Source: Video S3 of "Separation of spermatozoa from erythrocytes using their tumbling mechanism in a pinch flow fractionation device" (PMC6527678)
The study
The authors build a pinched flow fractionation chip for sorting cells in testicular biopsy samples. A cell sample and a buffer stream join in a narrow pinched section (50 µm wide, 125 µm long), which opens abruptly into a broadened section 2500 µm wide that splits into two outlets. The channel is 50 µm deep. Boar spermatozoa (about 45 µm long, head 4 µm wide) stand in for human ones and are mixed with diluted donor whole blood; erythrocytes are about 8 µm across and 2 µm thick.

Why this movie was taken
To record both cell types in the broadened section, after the pinch. The methods describe a high-speed camera on a microscope with a ×10 phase contrast objective; no fluorescent marker is mentioned for this recording. Single view, 1,000 frames per second, played back 34.5 times slower. Scale bar 100 µm. No clock is visible in the frames supplied. The outlet flow setting and exact cell mixture for this clip are not stated.

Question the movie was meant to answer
Where do spermatozoa and erythrocytes lie across the broadened channel, relative to its side wall and to each other?

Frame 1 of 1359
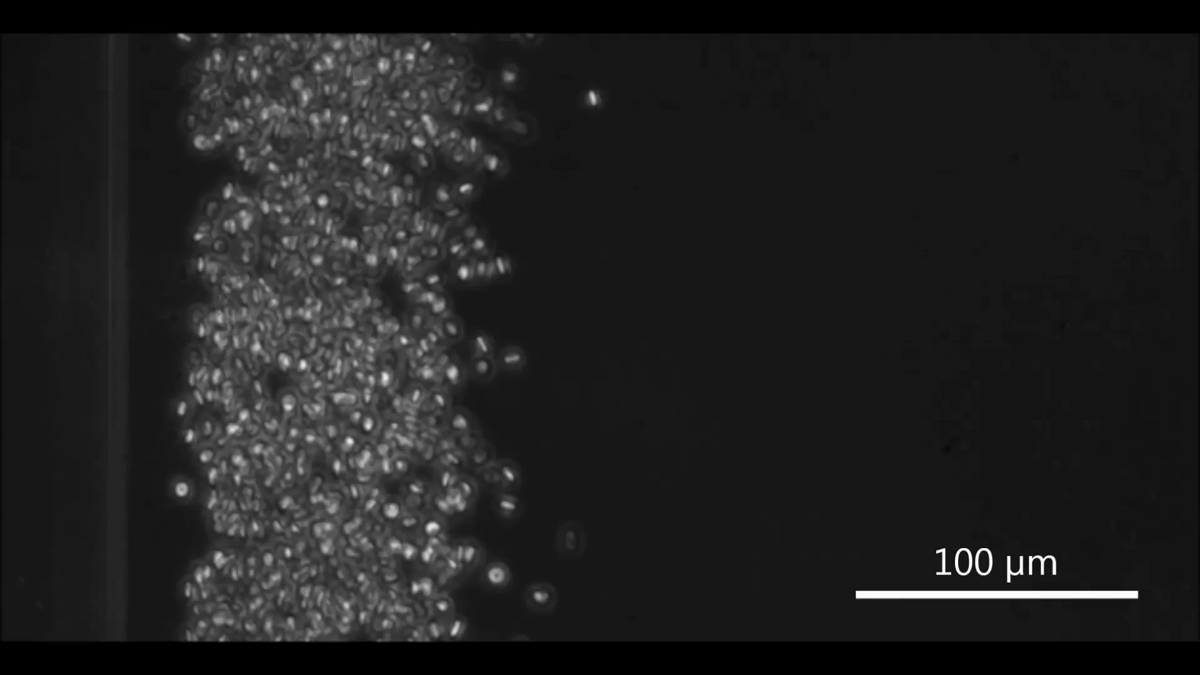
Pinched flow fractionation sorts cells by where their centres can sit in a narrow passage. Buffer presses the sample against one wall of the 50 µm pinch, and a larger or differently oriented cell keeps its centre farther from that wall. When laminar flow fans out into the 2500 µm section, these micrometre offsets become much wider separations. The movie tests how this treats two awkward shapes: the flexible, disc-like erythrocyte, whose effective size depends on its orientation, and the spermatozoon, with its small head and long flagellum.

Erythrocytes dominate now, already confined to a crowded stream that begins roughly 20–25 µm from the side wall and extends to about 125 µm. A few stragglers lie farther out, while the remaining visible channel is essentially cell-free buffer. Isolated cells appear as rings or short bars, as expected for biconcave discs seen face-on and edge-on, so their orientations vary here. That variation, crowding in the pinch and collisions between cells probably all broaden the stream. The clear strip along the wall fits steric exclusion magnified by the expansion, perhaps helped by hydrodynamic lift on deformable cells. I cannot confidently identify a spermatozoon; any within the dense stream could be hidden, so their relative position remains open.

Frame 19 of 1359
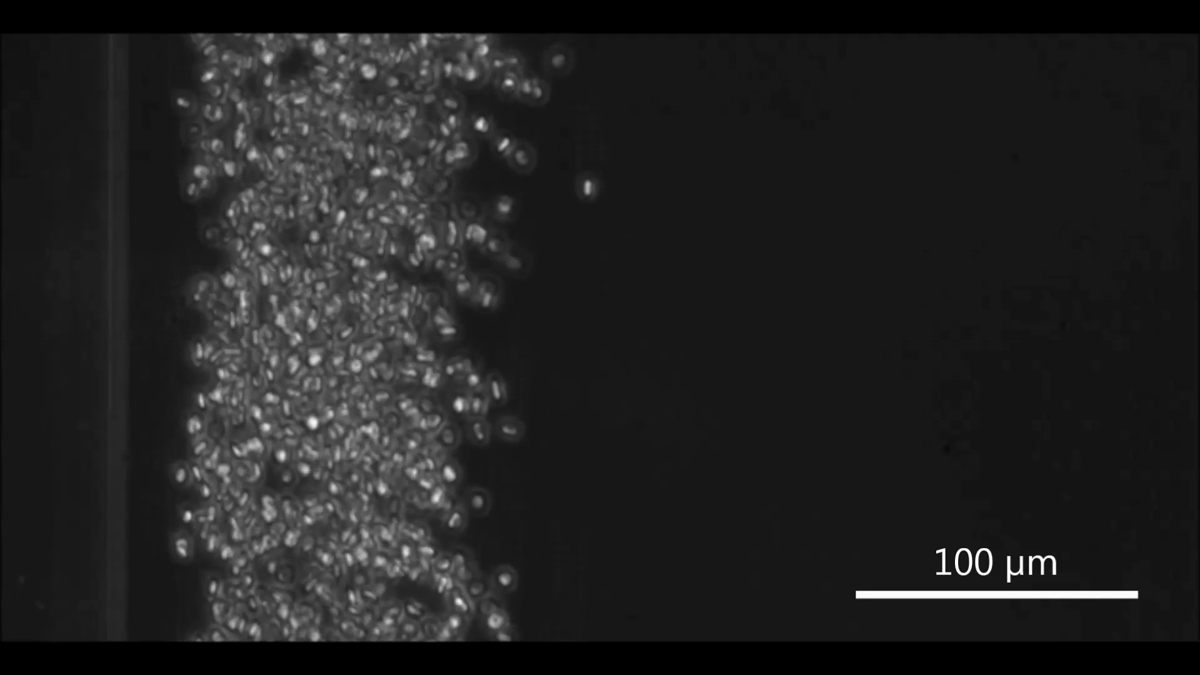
The erythrocytes are now being carried downstream along the side wall, almost without drifting sideways. A cell on the wall-side edge advanced about 20 µm and the outermost straggler about 31 µm, each keeping its distance from the wall to within about 2 µm. The sorting decision was therefore made upstream, and here laminar flow just preserves it.

Speed does not simply rise with distance from the wall. At the buffer-side edge, a short row of cells covered about 45 µm (roughly 2.5 mm/s at 1,000 frames/s), overtaking an edge-on pair slightly farther out that covered only about 26 µm. The slower cells probably travel nearer the floor or ceiling of the 50 µm deep channel, where flow is slower. The stream is thus a projection of cells stacked in depth, so its apparent crowding overstates true contact. That edge-on pair barely rotated, suggesting little tumbling over these 18 ms. I still cannot identify a spermatozoon.

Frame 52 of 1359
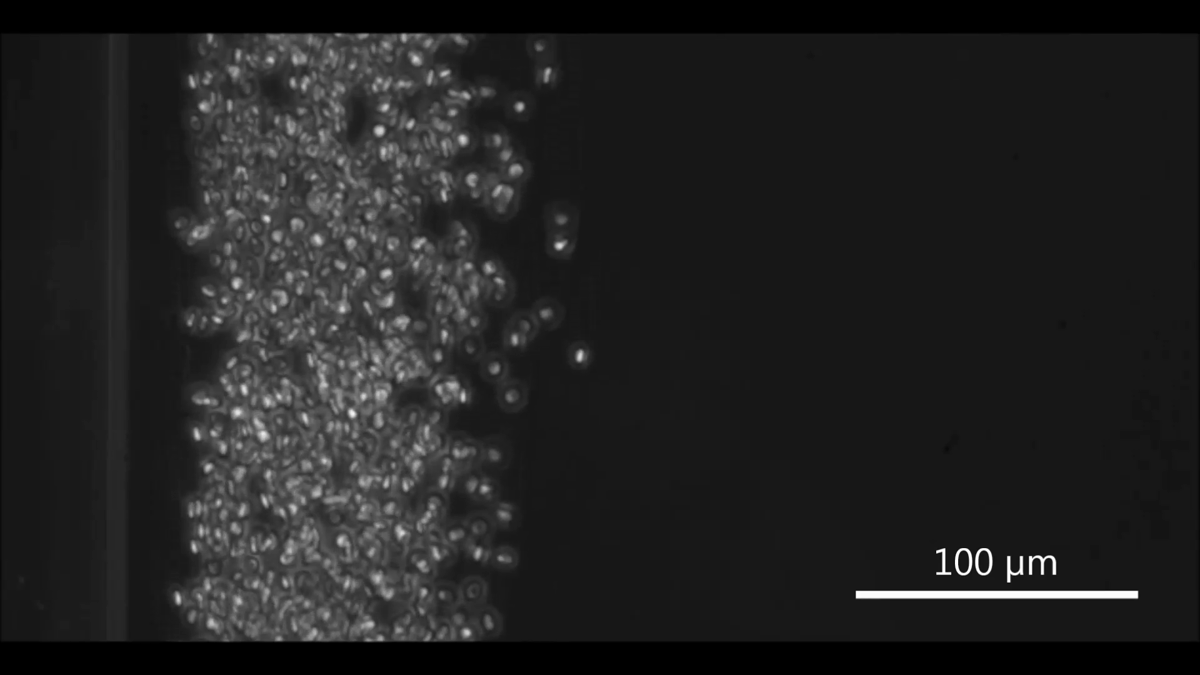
The erythrocytes keep following steady laminar streamlines, and longer tracks show that these lean slightly toward the side wall. The outermost straggler travelled about 60 µm (1.8 mm/s, close to its earlier speed) and moved roughly 2.5 µm wallward. A ring-shaped cell nearer the dense stream covered about 90 µm and moved nearly 4 µm. Drift thus scales with distance travelled, about 4% for both, as expected for passive transport rather than migration by each cell. Wall lift would push the other way. My earlier "almost without drifting sideways" therefore holds only approximately.

The faster cell closed its lag behind the straggler from about 45 to 15 µm, which supports the idea that cells share lateral positions but probably ride at different depths. Two newly arrived stragglers stay about 10 µm apart, so they probably share a depth. The dense stream keeps its wall gap and width, suggesting steady feeding from the pinch. I still cannot confidently identify a spermatozoon.

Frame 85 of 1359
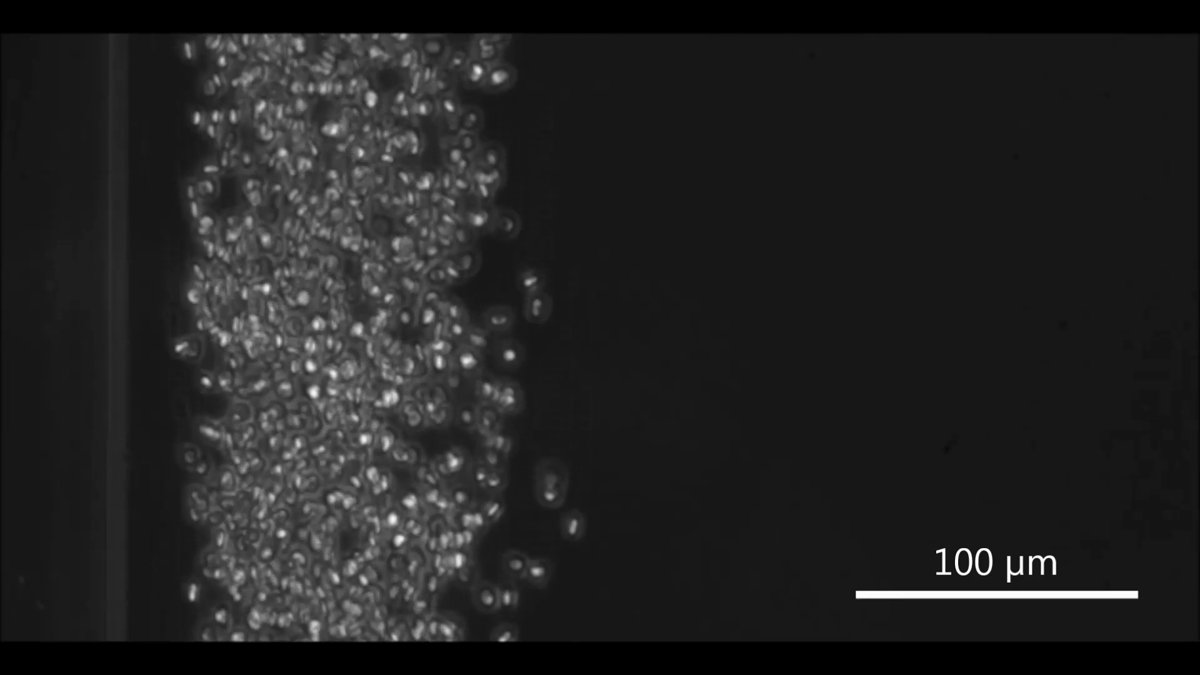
The erythrocytes are still carried passively at different speeds, and lateral position does not fix downstream order. The ring-shaped cell near the dense stream, about 15 µm behind the outermost straggler at frame 52, has passed it and leads by a similar distance while staying about 12 µm nearer the wall. It advanced about 92 µm against the straggler's 60 µm, again fitting different depths in the flow.

The two stragglers I described as staying about 10 µm apart have now closed until their images overlap, so they probably do not share a depth. A second pair upstream keeps its 10 µm spacing over about 82 µm, as expected for cells in nearly the same flow layer. A cluster at the wall-side edge moved only about 44 µm (1.3 mm/s), consistent with no-slip drag from the side wall, yet it kept its wall gap. Still no identifiable spermatozoon.

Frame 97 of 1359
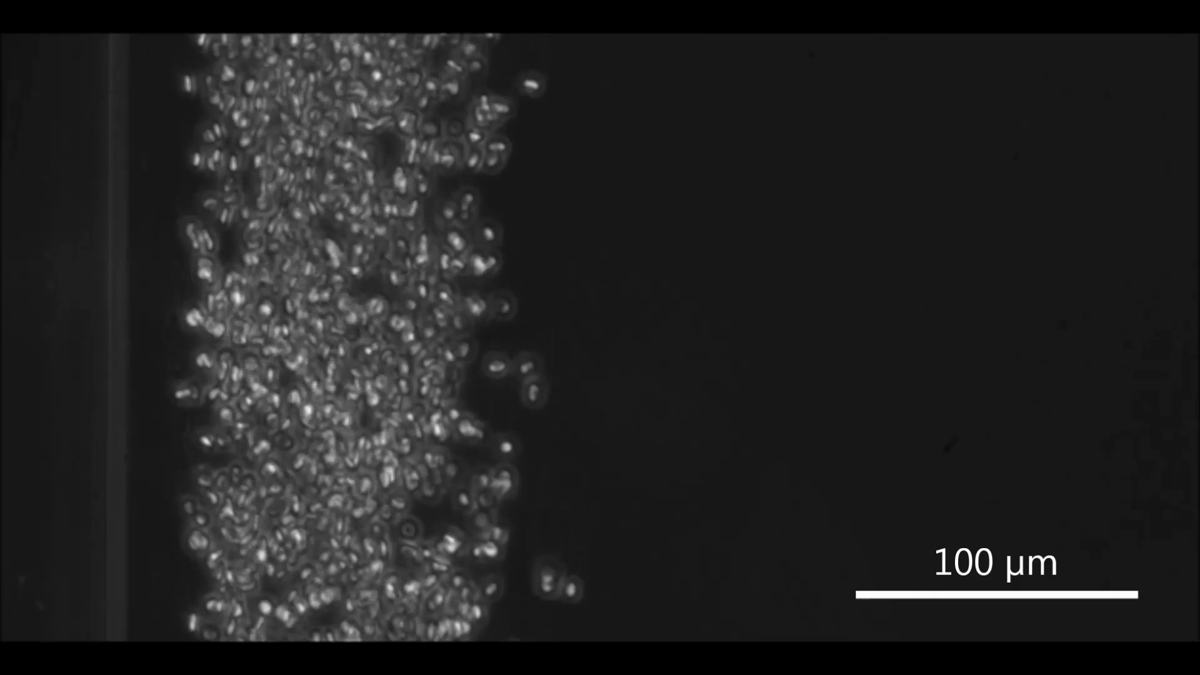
Depth in the channel is still shearing the erythrocytes past one another while each holds its own lane. The overlapping pair advanced about 34 µm against the outermost straggler's 23 µm, cutting its lag from about 15 to 3 µm while staying 8–9 µm nearer the wall. A cell at the buffer-side edge moved only about 17 µm, no faster than a wall-side cell over 100 µm away, so side-wall drag is not needed to explain slow cells; both probably ride near the floor or ceiling. In a gap within the stream, a face-on cell with concentric rings, as expected out of focus, moved at an intermediate speed, supporting stacking in depth.

At one millisecond per movie frame, as the stated playback implies, the pair travels at about 2.8 mm/s and the straggler at 1.9 mm/s, in line with the earlier values. No spermatozoon is identifiable.

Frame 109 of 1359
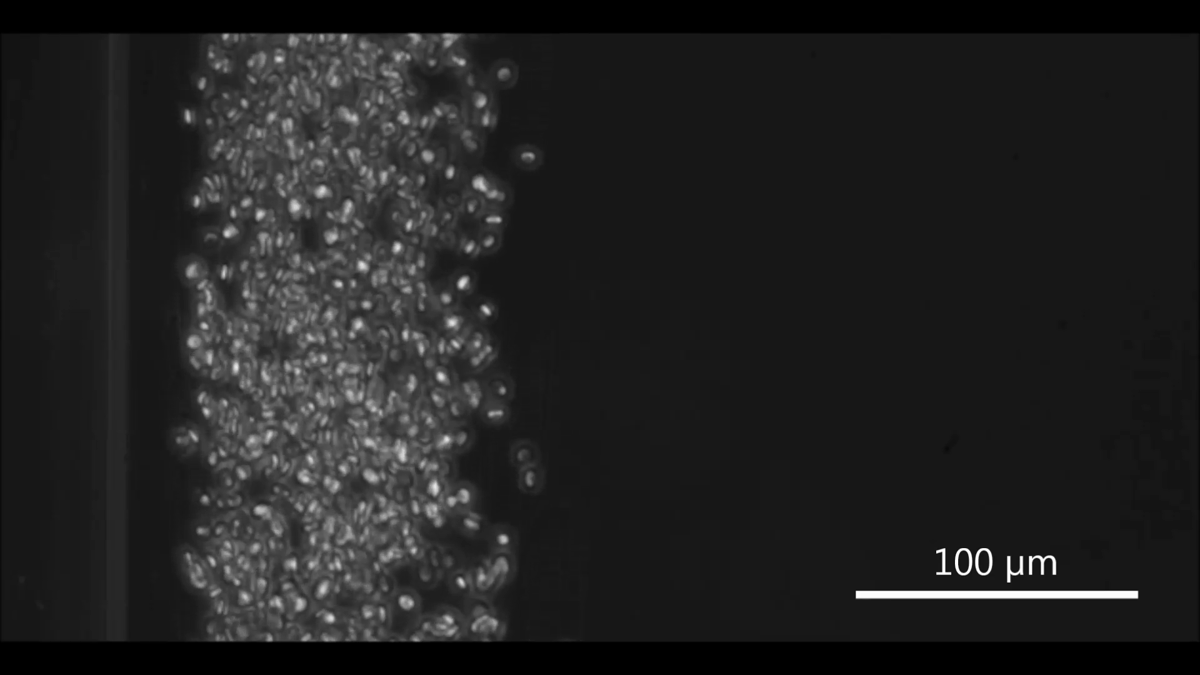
The erythrocytes keep travelling as independent passengers in steady laminar flow, and depth rather than lateral position still best explains their speeds. The outermost straggler was overtaken by its wall-side partner, as their closing gap predicted, before both left the view. At the buffer-side edge, a ring-shaped cell advanced about 30 µm against 16 µm for an edge-on neighbour close to its lane, cutting its lag from about 21 to 8 µm. That is roughly 2.5 against 1.3 mm/s. The spaced outer pair also advanced about 30 µm with its 9 µm gap intact, so its cells still share nearly the same flow.

The most wall-side cell also moved only about 16 µm, keeping its wall distance while its image changed from a short bar to a rounder ring. It probably rotated in sheared flow, although a focus change is possible. Reorientation here no longer affects its sorting, which was set at the pinch.

No 45 µm spermatozoon can be distinguished.

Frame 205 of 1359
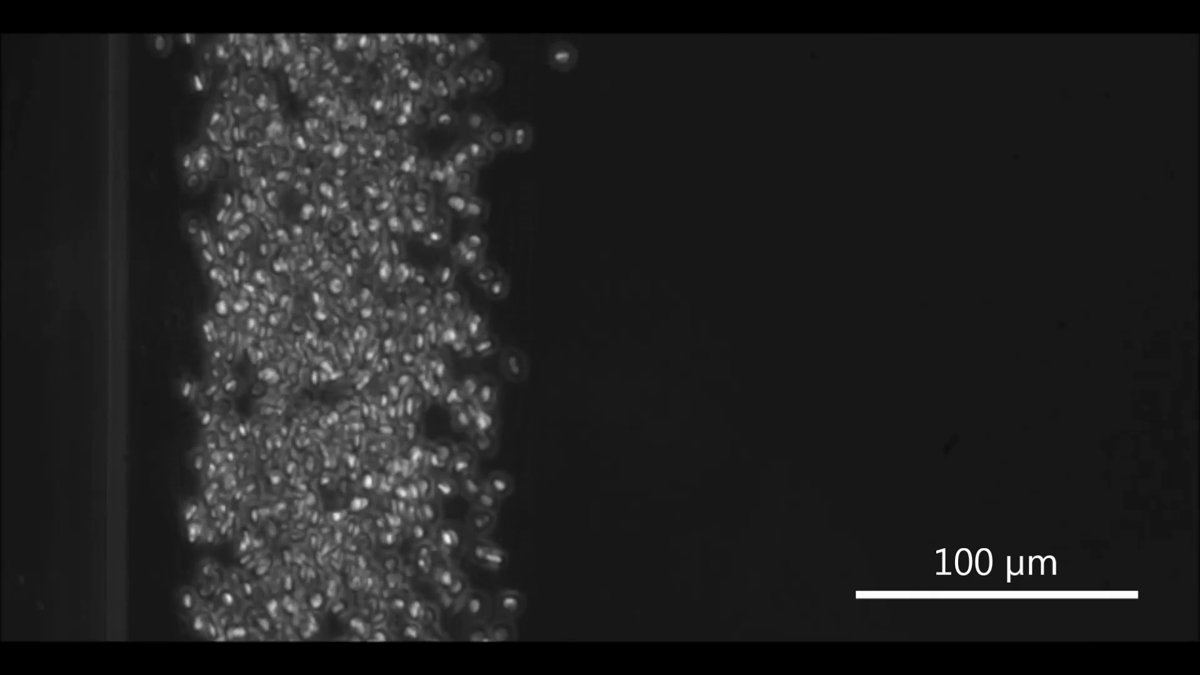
The pinch has now supplied a largely new set of erythrocytes, and they occupy the same band, so the sorting is steady although its individual passengers change. The straggler at the buffer-side fringe travelled about 140 µm before frame 173 and drifted some 5 µm wallward, again close to 4%, whereas the most wall-side cell covered only about two-thirds of that distance per step. This supports passive transport at different speeds.

The tails are wider than I implied: one newly entered cell lies only about 13 µm from the wall, inside my 20–25 µm clear strip, and another about 154 µm out. A roughly 50-fold width increase suggests that a 10 µm shift here reflects only a few tenths of a micrometre at the pinch, though outlet flow alters that magnification. Slight differences in size, orientation or collisions could therefore probably produce such outliers. A brief elongated profile of about 20 µm at the buffer-side edge is better explained by overlapping erythrocytes; I still see no convincing spermatozoon.

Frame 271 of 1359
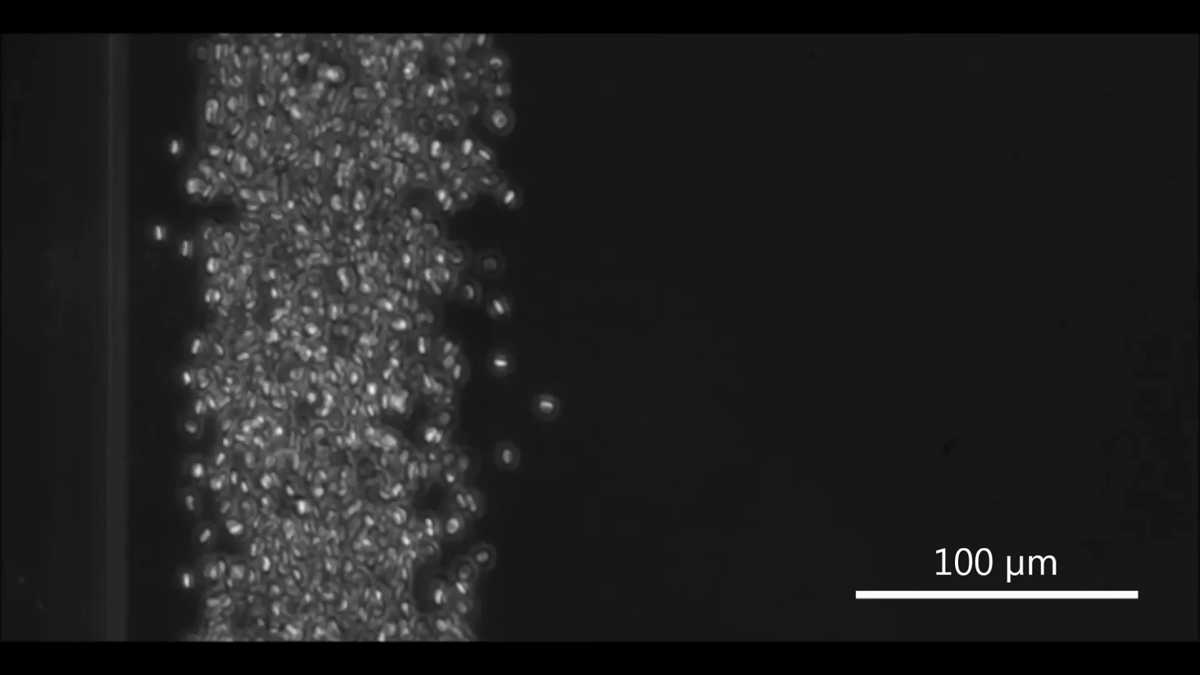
Streamlines bend differently across the channel, so wallward drift is not a fixed 4% everywhere, as I had suggested. The outermost erythrocyte travelled about 124 µm and shifted 5–6 µm toward the wall, whereas the cell about 12 µm from the wall travelled about 68 µm with no measurable shift. That fits passive transport, because fluid beside a solid wall must run parallel to it.

The wall-side cell's slower progress, 55% of the straggler's, is also near what side-wall drag alone would give at that distance in a 50 µm deep channel. Side-wall drag may therefore matter for this cell, though I cannot separate it from depth.

The dense stream keeps its wall gap, while its buffer-side edge fluctuates by roughly 10 µm and gaps between erythrocytes pass through, probably from uneven feeding. Neighbouring fringe cells appear to merge briefly into one elongated profile, supporting overlap as the source of such shapes. No spermatozoon is identifiable.

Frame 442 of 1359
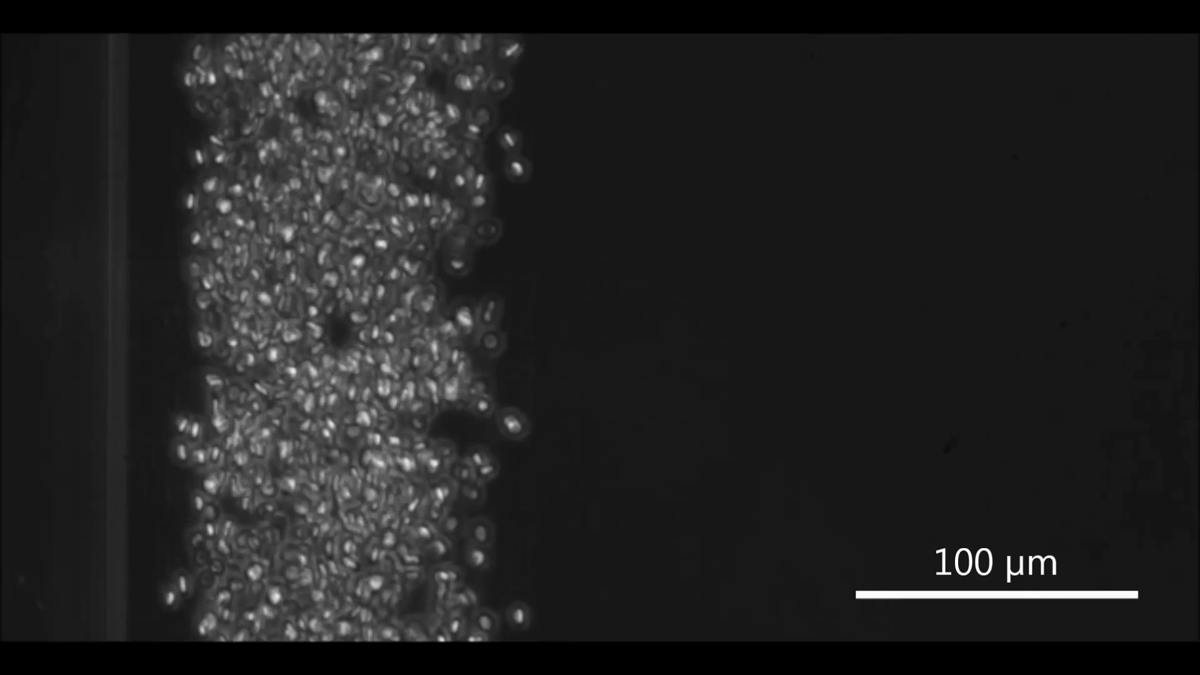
The erythrocytes remain passive passengers, and this longer stretch strengthens the idea that streamlines bend less near the wall. The cell about 12 µm from the wall covered roughly 145 µm more before leaving, with under 1 µm of sideways shift. A new outermost straggler travelled about 160 µm by frame 385 and moved some 7–8 µm wallward.

A ring-shaped erythrocyte ran about 1.5 times faster than this straggler although it lay about 14 µm nearer the wall, so depth again outweighs lateral position. Rings have outpaced compact or edge-on cells before. Perhaps they ride near mid-depth, out of focus, while slower cells nearer the floor or ceiling are turned edge-on by stronger shear; erythrocytes are known to roll in shear flow, but focus alone could produce the rings.

The far stragglers have left without replacement, leaving the buffer-side fringe near 140 µm, while the dense stream keeps its wall gap. The tails thus reflect occasional cells within steady sorting. I still see no identifiable spermatozoon.

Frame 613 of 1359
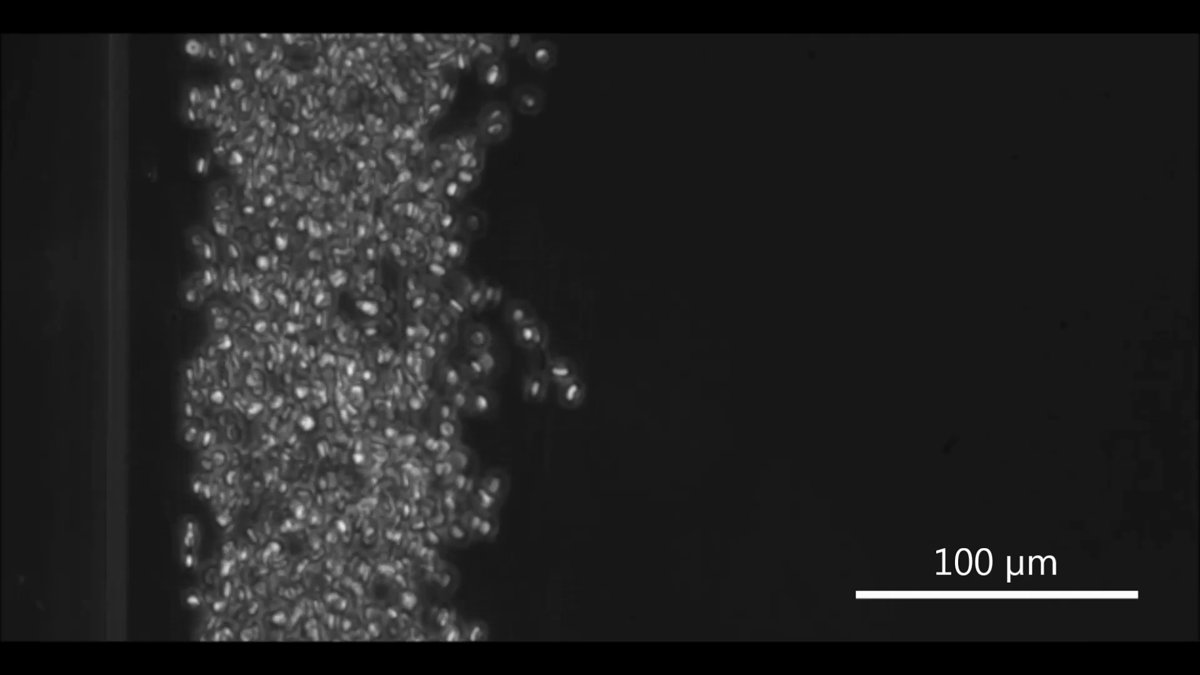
The pinch keeps delivering erythrocytes to the same band, but its far tail fills in bursts. After the empty spell at frame 442, stragglers reappear about 155–160 µm from the wall, followed by an oblique train of about five cells. Uneven feeding or collisions in the pinch probably release such groups together.

This train is about 34 µm long, but it looks like separate bodies rather than a small head with a flagellum. It shortened from roughly 41 µm between frames 585 and 613 as its trailing, more wall-side cells gained on the leader. Independent erythrocytes at different depths would do this, though a hidden flagellum cannot be excluded.

A bright doublet nearer the stream tumbled or rotated, going from two spots to one and back to two over about 200 µm. A straggler ahead of it turned from bar to ring and back to bar at constant speed between frames 490 and 550, which fits rotation better than a change of depth.

From about frame 556, a small, faint body enters the clear strip, roughly 8 µm from the side wall, and creeps along it. It is much smaller and dimmer than an erythrocyte. A platelet or fragment from the blood is possible. No spermatozoon is convincingly identifiable.

